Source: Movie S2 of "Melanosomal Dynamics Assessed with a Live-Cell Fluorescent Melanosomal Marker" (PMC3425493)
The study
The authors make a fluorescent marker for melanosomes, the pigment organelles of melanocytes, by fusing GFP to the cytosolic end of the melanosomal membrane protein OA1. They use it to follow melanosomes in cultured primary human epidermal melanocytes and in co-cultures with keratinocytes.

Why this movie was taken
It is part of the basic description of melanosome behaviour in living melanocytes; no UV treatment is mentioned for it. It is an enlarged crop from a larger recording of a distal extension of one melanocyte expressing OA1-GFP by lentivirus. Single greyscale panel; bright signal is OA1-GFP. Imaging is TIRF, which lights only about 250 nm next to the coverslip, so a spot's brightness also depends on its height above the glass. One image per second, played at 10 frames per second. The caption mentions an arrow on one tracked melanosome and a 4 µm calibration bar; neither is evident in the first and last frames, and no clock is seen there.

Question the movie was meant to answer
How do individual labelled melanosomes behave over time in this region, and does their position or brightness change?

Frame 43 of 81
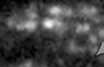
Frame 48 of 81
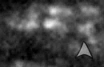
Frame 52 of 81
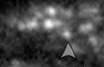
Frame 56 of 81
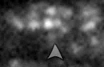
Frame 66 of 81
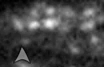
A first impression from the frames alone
One melanosome runs a nearly straight course past confined neighbours, with pauses and membrane approaches occurring separately. Seen: an OA1-GFP spot passes the confined row without reversing. It is brightest near frame 52 while moving at full pace. It nearly stops at about frames 58-62 while only moderately bright, almost vanishes at frames 63-66 while covering a large distance, and brightens again at frame 67. Established: TIRF brightness falls steeply with height, and mouse melanosomes make microtubule runs at comparable speeds (notes). Inference: the organelle follows a track that undulates in height, and its pauses are not simply cortical capture. Confined and mobile organelles sharing one extension suggests that capture depends on organelle state, not only on proximity to the cortex. This is one organelle with few steps.

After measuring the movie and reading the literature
One melanosome's fast run, dimming and brightening
A single labelled pigment organelle crosses about 11 micrometres of a pigment cell's arm in about half a minute, changing brightness along the way without any detectable link between brightness and speed, and the authors had already shown this run and read its brightness changes as changes in height.

What could not be tested comes first. No filament is labelled, height is not calibrated, no drug or mutant is shown, and there is one fast run in one cell. The cause of the brightness changes and any role of cortical capture are therefore inference.

The run itself is real. Movie S2 is a 1:1 crop of Movie S1. After subtracting the stationary background, one spot is present in 33 of 33 frames from 43 to 75. It covers 11.3 µm, stays within 0.09 µm RMS of a straight line and takes no backward step in 32. Its mean step, 0.36±0.03 µm/s, matches the authors' 0.34±0.05. It slows, without quite stopping, at frames 57-62.

Its brightness changes more than noise or lamp flicker allow: 97 at frame 52, 39-54 at 63-66, 96-100 at 67-68, against a null of -2.5±7.9. The order survives five background methods. The spot dims at 63-66 but does not almost vanish, and one of its two peaks includes a slow step.

Speed and brightness show no detectable relation (Spearman -0.03; -0.16 to +0.17 over all variants in the clear lane). This is a weak null: a true correlation of 0.5 would be seen 59% of the time. Against it stand the slow step at the second peak, a slight brightening during the slow bout, and a pooled value of -0.13 over 14 S1 tracks that I do not trust. None of those tracks is an independent fast run.

The best reading is one melanosome on a filament, probably a microtubule, whose height varies. The claim that organelle state decides capture is not supported: no state is measured. On one baseline the runner peaks at 126 and six residents average 88-183; with organelle size and marker load unknown, that cannot show equal nearness to the membrane. My earlier statement that the runner stayed dimmer than the brightest residents mixed baselines and is withdrawn.

The source paper already presents this run in Fig. 4B and says its intensity changes reflect z-position. It also describes fast, microtubule-like and slow, docked melanosomes in one extension, and switches between them. Calibrated 3D tracking elsewhere shows vesicles shifting tens of nanometres in z during microtubule runs and pausing at crossings (PMC5482975), and vesicle pauses have been described as microtubule-bound (PMC12937800).

What is left is an unplotted, low-power null from one organelle. Interest is low.

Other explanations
1. Relay of different organelles. For: dimming at 63-66 between the slow bout and second peak. Against: present in 33 of 33 frames on one line, with no second spot and no residual left behind. About 0.05.
2. Noise, lamp or focus. Against: fixed spots change by only 5-7 levels frame to frame. Below 0.05.
3. Brightness set mainly by something other than height: overlap with residents, orientation, display scaling, compression. For: overlap likely near x 90 (frames 45-48) and x -3 (73-75), and the frame 52 value depends on background (94-126). Against: the second peak is in the dark lane. About 0.2.
4. Brightness and slowing are truly linked but missed in one run. For: low power; 67->68 slow step at a peak; pooled S1 -0.13 (which is not trusted). Against: frame 52 is at full pace; correlations -0.16 to +0.17 over all variants. About 0.3.
5. Myosin-Va/actin run. For: PMC4131108 argues for myosin-Va long-range centrifugal transport. Against: straight and fast, as expected on microtubules (established knowledge). Not excluded. About 0.15.
6. Pause at a filament crossing or obstacle rather than capture, as reported in PMC5482975. Compatible with the best explanation; untested here.
Rivals overlap, so these do not sum to 1.

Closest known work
Nearest: PMC3425493 (source, opened): same run, same intensity-as-height reading, same fast/docked coexistence. Left as new: only that brightness and speed show no detectable relation in this 1 run, which the paper does not plot.
PMC5482975 (opened, passages): endolysosomes in 3D along microtubules; z changes over 40 nm in 26% of active sub-trajectories (mean 73 nm), pauses at microtubule crossings (about 6 s), z shifts when switching. Calibrated z and labelled tracks; different organelle; does not test distance from the membrane in the passages I read.
PMC12937800 (opened, passages): Rab6A vesicle pauses in TIRF described as microtubule-bound, motor-driven states; excludes large z excursions.
PMC4195697 (opened, passages): insulin granules in TIRF are stationary, diffusive-like or directed near the membrane; same coexistence, other organelle.
PMC4131108 (opened, passages): argues against melanosome tethering and for myosin-Va transport; bears on the capture claim.
PMC3423385 (opened, but search words hit only references; abstract used): GLUT4 vesicles and microtubules in TIRF.
PMC4595625 (abstract only): two-wavelength TIRF for microtubule height.

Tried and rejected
Arrow tracking by template failed; rows were restricted instead. The whole-field kymograph is dominated by the drawn arrow and box labels, not used for speed. Phases before frame 43 and after 75: the authors' arrow implies slow phases at both ends, but the spot cannot be separated from neighbours there, so no slow-fast-slow claim. Other organelles brightening at the same places along the path: no full traverse, so a fixed undulating track is untested. Pooled S1 correlation (-0.13, nominal p 0.015) went against the null but is not trusted: autocorrelated points, arrow contamination, and localisation noise makes dim spots look faster. Lag correlations of -0.48 at -4 and 0.50 at +4 frames not trusted: few points, nine lags. Withdrawn: the comparison of runner and resident brightness on two different baselines; redone on one baseline in a check.

